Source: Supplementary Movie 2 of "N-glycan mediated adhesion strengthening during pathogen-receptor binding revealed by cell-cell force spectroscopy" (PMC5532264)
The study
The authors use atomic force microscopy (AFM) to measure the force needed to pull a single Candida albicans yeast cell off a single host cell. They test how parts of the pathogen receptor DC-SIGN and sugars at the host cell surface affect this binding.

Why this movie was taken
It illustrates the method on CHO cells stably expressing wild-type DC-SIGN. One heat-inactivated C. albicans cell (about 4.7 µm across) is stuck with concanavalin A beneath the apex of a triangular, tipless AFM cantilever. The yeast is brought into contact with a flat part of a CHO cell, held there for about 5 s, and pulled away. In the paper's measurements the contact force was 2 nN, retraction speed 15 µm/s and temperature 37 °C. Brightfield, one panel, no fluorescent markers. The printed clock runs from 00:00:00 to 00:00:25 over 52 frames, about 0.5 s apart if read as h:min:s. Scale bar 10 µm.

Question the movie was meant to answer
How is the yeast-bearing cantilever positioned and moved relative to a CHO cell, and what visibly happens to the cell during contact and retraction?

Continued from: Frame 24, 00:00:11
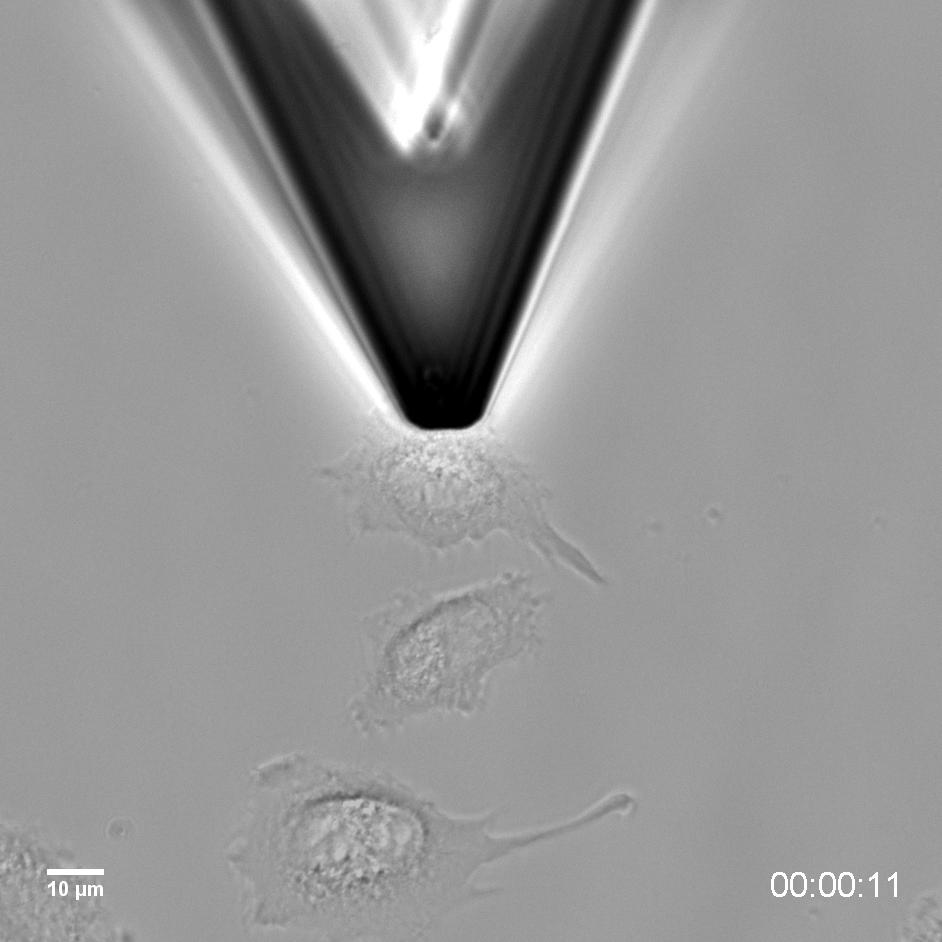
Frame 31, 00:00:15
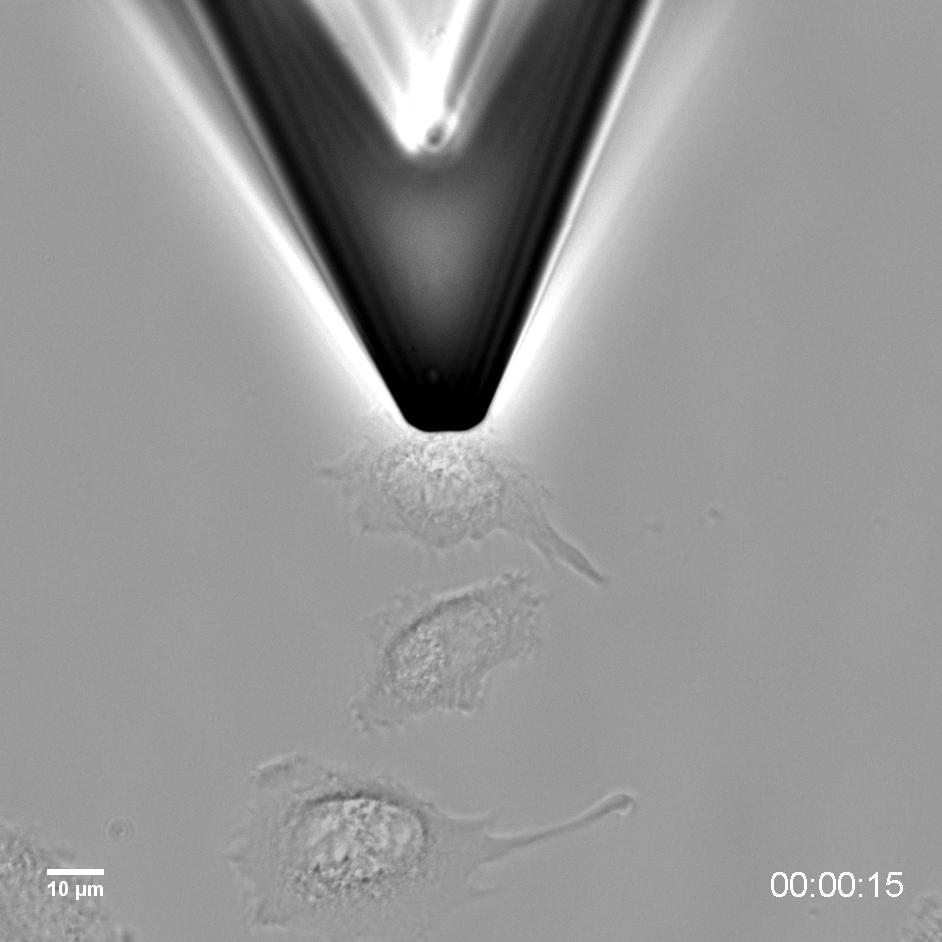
The yeast is now most likely in the held contact with the host cell, giving DC-SIGN time to bind more mannan. The cantilever's apex settles slightly further within the first half second or so, then stays dark, crisp and in place for about three seconds. This is far longer than the earlier dip and fits the planned 5 s hold, so it supports the earlier suggestion that this descent began the measured contact.

Beneath the apex, receptors already facing the wall could bind first, with others probably joining as they diffuse in and as the soft membrane and cortex creep around the yeast, enlarging the contact. Single lectin-sugar bonds are generally weak and short-lived, so adhesion would depend on many of them together. None of this is visible.

The host cell's exposed margin, nuclear region and tapering process do not move, showing no cell-wide contraction or retraction under the load. Contact strength will be tested only on retraction.

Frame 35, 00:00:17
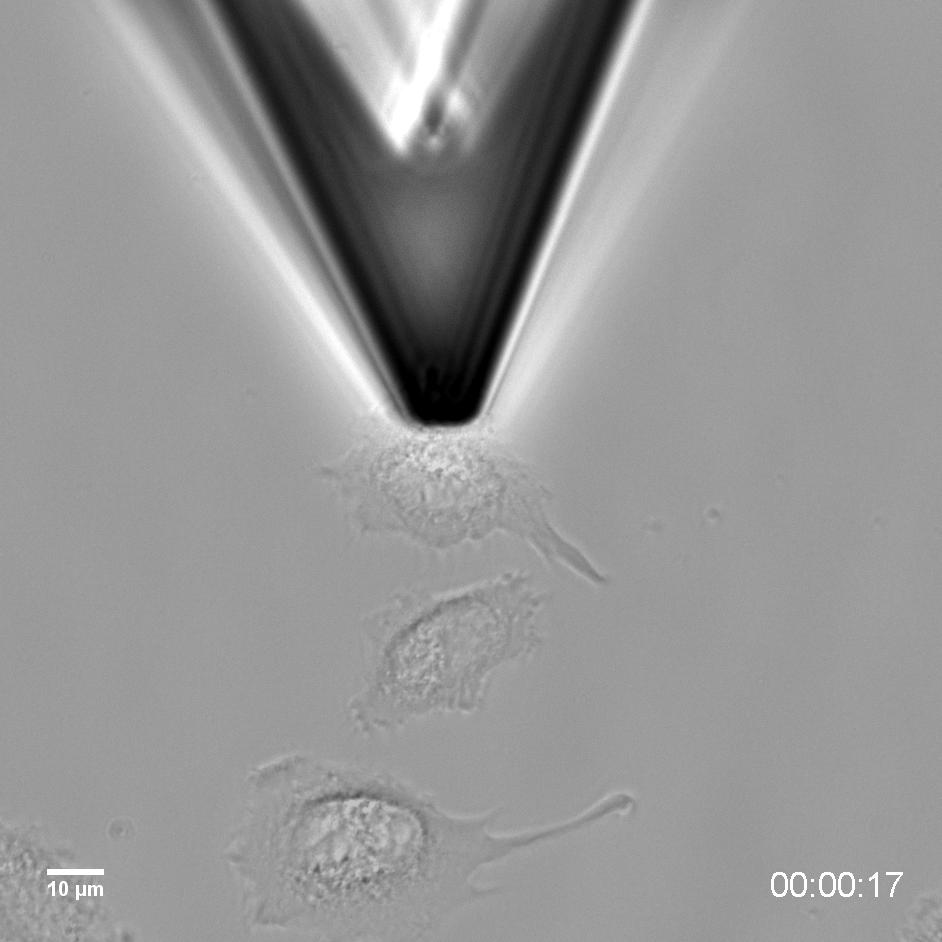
The yeast is now being pulled off the host cell after its long contact, so bonds formed during the hold come under load or are already breaking. The cantilever's apex stays crisp and fixed for about another 1.5 s, then blurs within roughly half a second while the CHO cells remain sharp. The low position thus lasted about 5 s in all, which strongly supports reading it as the planned hold.

As the lever rises, bonds at the rim of the contact probably fail first, passing load inward. Receptors still tied to the cortex would resist more stiffly. Those that slip free could draw membrane into thin tethers, keeping the cells linked after the main contact has opened.

The host's nuclear region, exposed margin and tapering process do not shift, so its substrate adhesions outlast the pull and any stretching is local or vertical. Whether the yeast has fully detached cannot be seen from above.

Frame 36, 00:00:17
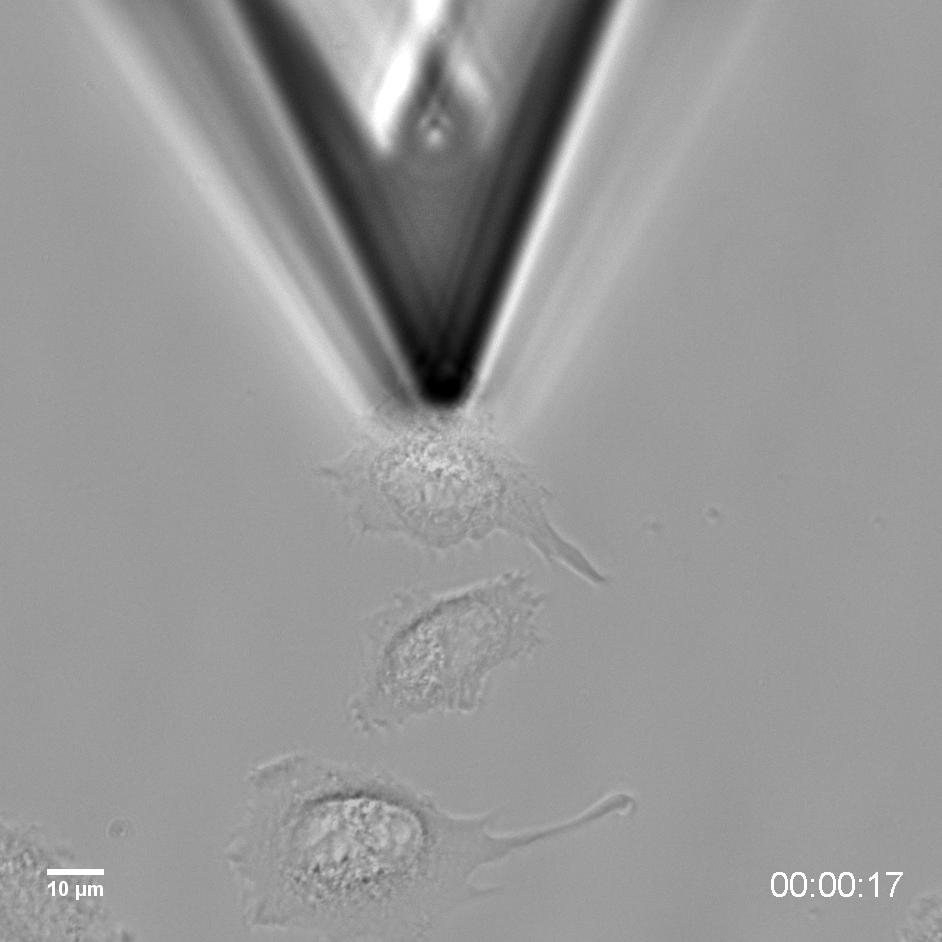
The yeast is still being drawn away from the host cell. Over this half second the cantilever's apex blurs further while the CHO cells stay in focus, so the retraction that ended the hold is continuing. At the paper's 15 µm/s, this step alone could add about 7 µm of separation. The main DC-SIGN–mannan contact has therefore probably broken, because a cortex anchored by adhesions is unlikely to stretch that far without distorting the cell around it. Membrane tethers are the likeliest remaining links: in other cells they slide out from the cortex under tens of piconewtons, too little to move the cell body and too thin to see here.

The host margin uncovered beside the apex keeps its granular, ruffled texture, with no visible tear or pulled-up fold, and the nuclear region and tapering process stay in place. Any damage or membrane left on the yeast would be hidden.

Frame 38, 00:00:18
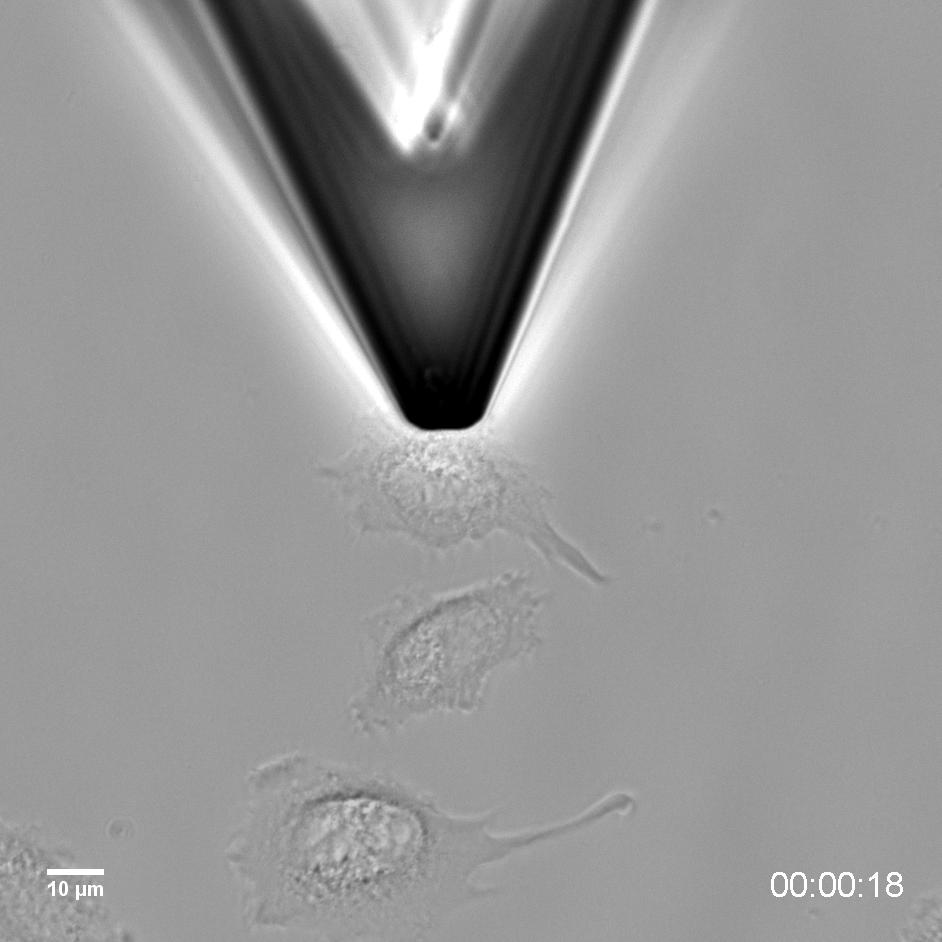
The yeast is pressed back toward the same patch of the host cell, so DC-SIGN probably gets a fresh chance to bind mannan. The cantilever's apex sinks slightly in the first half second, then drops quickly to a crisp, dark outline while the CHO cells stay in focus and do not shift sideways. The retraction therefore ended after about a second, and a new approach has begun.

Any membrane tether that survived the lift would now slacken, and in other cells it would be drawn back into the surface by membrane tension. If the contact had fully broken, receptors could rebind, unless some were torn out and left on the yeast wall. Repeated touches at one spot could thus differ from the first, though nothing here shows that they do.

The host's visible margin, nuclear region and tapering process look as they did before the pull, so the first full cycle left no visible lasting deformation outside the hidden contact site.

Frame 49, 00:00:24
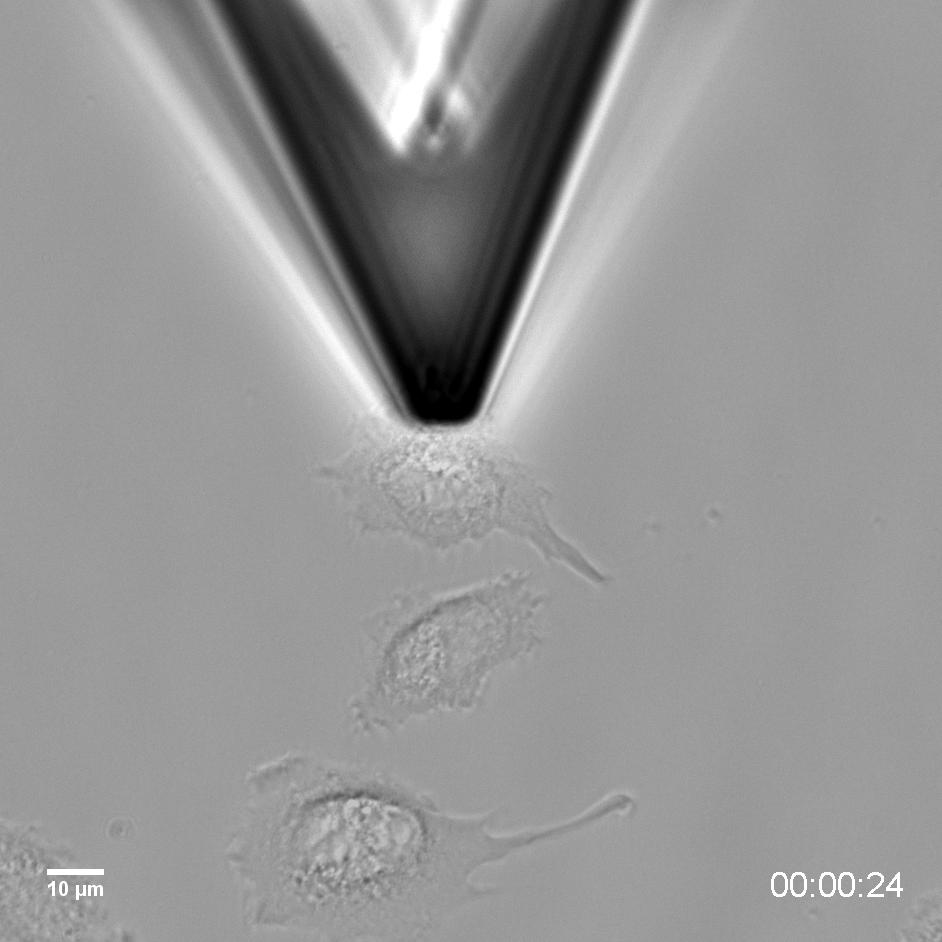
The yeast has completed a second contact with the host cell and is being pulled off again, so any renewed DC-SIGN–mannan bonds are under load or already broken. The cantilever's apex settles a little lower by 19 s, stays crisp and fixed for about 5 s, then blurs and rises within the last half second while the CHO cells stay sharp. The second hold therefore matches the first in length and height.

A faint round outline within the dark apex keeps the same place throughout this hold as in the first. If it is the yeast, concanavalin A kept its grip through the first pull and the same host patch was pressed again.

Such short contacts probably test receptors already at the surface. In HEK cells, DC-SIGN without Dectin-1 gathered only modestly at *Candida* contacts within 10 minutes and was not enough to drive engulfment (PMC7923000). Bonds that broke without losing the receptor could have re-formed.

The host's nuclear region, visible margin and tapering process again stay in place, so its adhesions withstand a second pull without visible cell-wide deformation. Full detachment, and whether this contact was weaker or stronger than the first, cannot be seen; that needs the force record.

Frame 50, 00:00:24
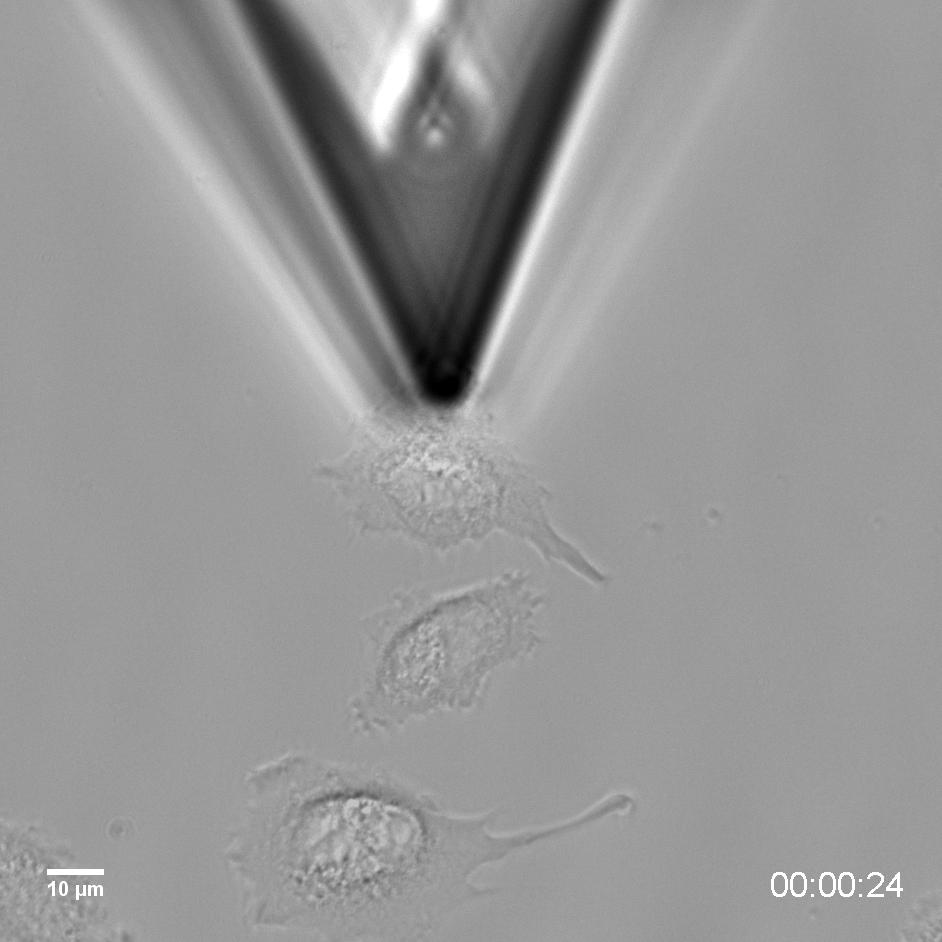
The yeast is being carried further from the host cell, so the second retraction is still under way. Within about half a second the cantilever apex blurs more and looks narrower and rounder, while the CHO cells stay sharp and fixed. At the paper's 15 µm/s, this step could add about 7 µm, so most DC-SIGN–mannan bonds have probably broken, with any surviving membrane tethers stretched longer and too thin to see.

The pull also tests the yeast's attachment to the lever: concanavalin A grips mannose-rich sugars too, and must outlast the host's bonds for the yeast to lift away. No round, yeast-sized body appears on the newly uncovered margin. That says little, because a yeast left behind would probably lie at the contact site, which the raised lever still covers.

That margin keeps its granular texture, and the nuclear region and tapering process move less than 0.1 µm, no more than in untouched neighbouring cells, as in the first pull.

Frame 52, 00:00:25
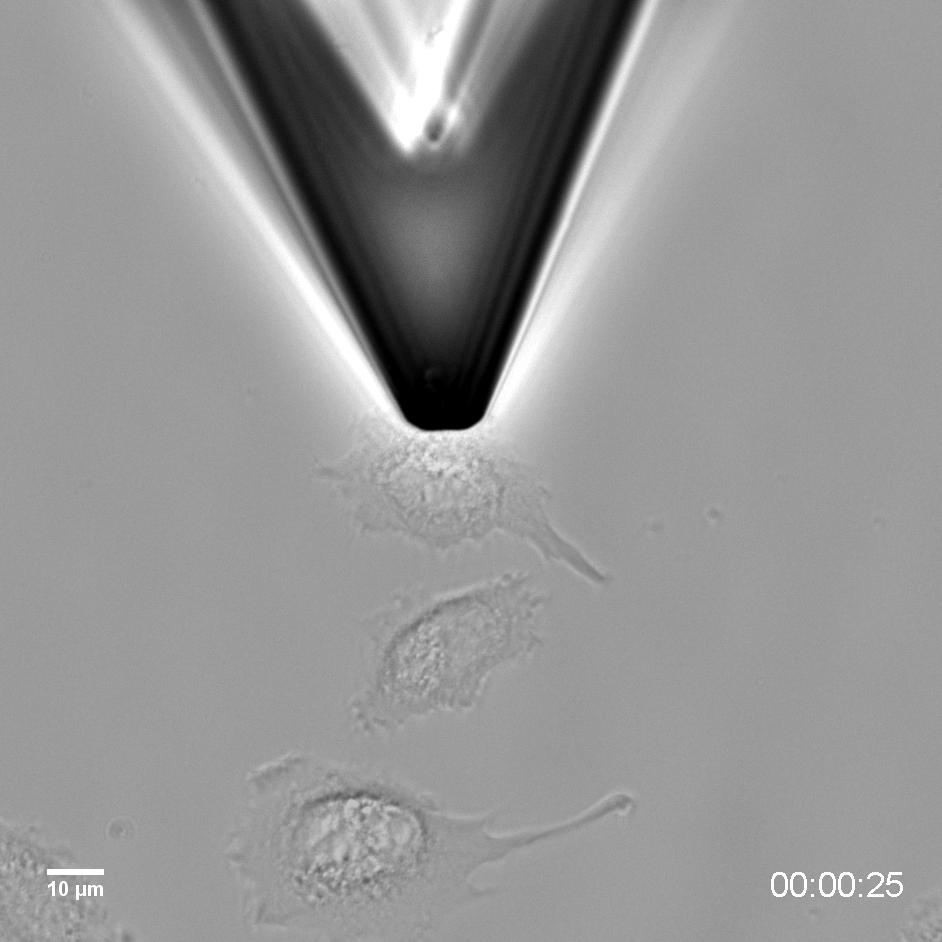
The yeast is brought back toward the same patch of host membrane, so DC-SIGN may soon get another chance to bind mannan. The cantilever's apex sinks slightly in the first half second, then drops quickly to a crisp outline while the CHO cells stay sharp and still, as it did before the second hold. It has not yet settled as low as it lay in the two holds, so contact is not established. The pull has ended; surviving tethers would slacken, and freed receptors could rebind. The movie stops here, so a full hold and release cannot be confirmed.

The faint round outline, roughly 4 µm across, still lies within the dark apex about 10 µm from its end, where it sat at the same stage of both earlier descents. It may be the yeast, though a mark on the lever is possible. If so, concanavalin A has kept its grip through two pulls, and contact lies well under the lever, where local membrane stretching would be hidden.

The host's exposed margin, nuclear region and tapering process show no lasting change after two long contacts, so any deformation has been local, reversible or concealed.

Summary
DC-SIGN on a CHO cell can bind mannan on a yeast wall. Adhesion comes from many weak bonds, and pulling loads them together with the membrane and cortex. The yeast and host began apart. From about 4 to 7 s all the CHO cells moved in step, too fast for crawling, so the stage probably brought one cell's thin margin beneath the raised probe, which waited at its starting height until about 9 s. The probe then came down for about a second and lifted at about 10 s. It went as low as in the later holds, so it probably touched the cell, but too briefly for the planned contact; a companion movie on an immature dendritic cell shows the same short dip first, so it is probably a routine surface-finding step. The probe returned at about 11 s and stayed low for about 5 s, probably forming bonds, then withdrew at about 17 s. A second contact, also about 5 s, began at about 18 s and ended just before 24 s. The probe was descending again at 25 s, when the movie stops. Throughout, the host's visible margin, nuclear region and tapering process kept their shape, so its adhesions withstood the pulls. Bond formation, tethers and detachment cannot be seen.

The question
Partly answered. Positioning is clear. Between 4 and 7 s the CHO cells are carried sideways together by about 60 µm, leaving the target's thin margin under a raised lever that keeps its place. Vertical movement is shown by focus: the apex is sharp at 9, 11–16 and 18–23 s and blurred at 7, 17 and 24 s, while the cells stay sharp. During contact and retraction the host shows no visible contraction, dragging or lasting distortion; at each pull its exposed parts move less than 0.1 µm, no more than untouched neighbours do. Any indentation or upward stretching beneath the opaque lever is hidden. The authors' legend counts three 5 s contacts, but only two complete holds are seen here. The movie therefore shows the procedure well, but contact, binding and detachment are inferred, and adhesion strength needs the force record.

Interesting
1. The contact may lie at the cell's outer edge. The faint 4 µm outline inside the apex, clearest during the two holds, projects within about 1 µm of where the host's margin ended before the lever covered it, if it is the yeast. Glass or a very thin lamella could then alter the measured force. Confidence is low. Fluorescent yeast and labelled membrane, imaged from below, would test this.

2. The same patch is touched repeatedly within about 15 s. This is fairly clear from the unchanged lateral position in both holds. Receptors or membrane lost to the yeast could weaken later contacts, while clustering could strengthen them, although in HEK cells DC-SIGN gathered only modestly at *Candida* contacts within 10 minutes unless Dectin-1 was present (PMC7923000). Comparing successive force curves, varying the wait and imaging tagged DC-SIGN on both cells would distinguish these.

3. CHO shape varies: some cells have long processes, one with a swollen tip, while others lack them. The shapes are clear; whether processes are trailing tails with different tension is a guess. Longer tracking, tether pulling and DC-SIGN staining could show whether cell polarity affects adhesion.

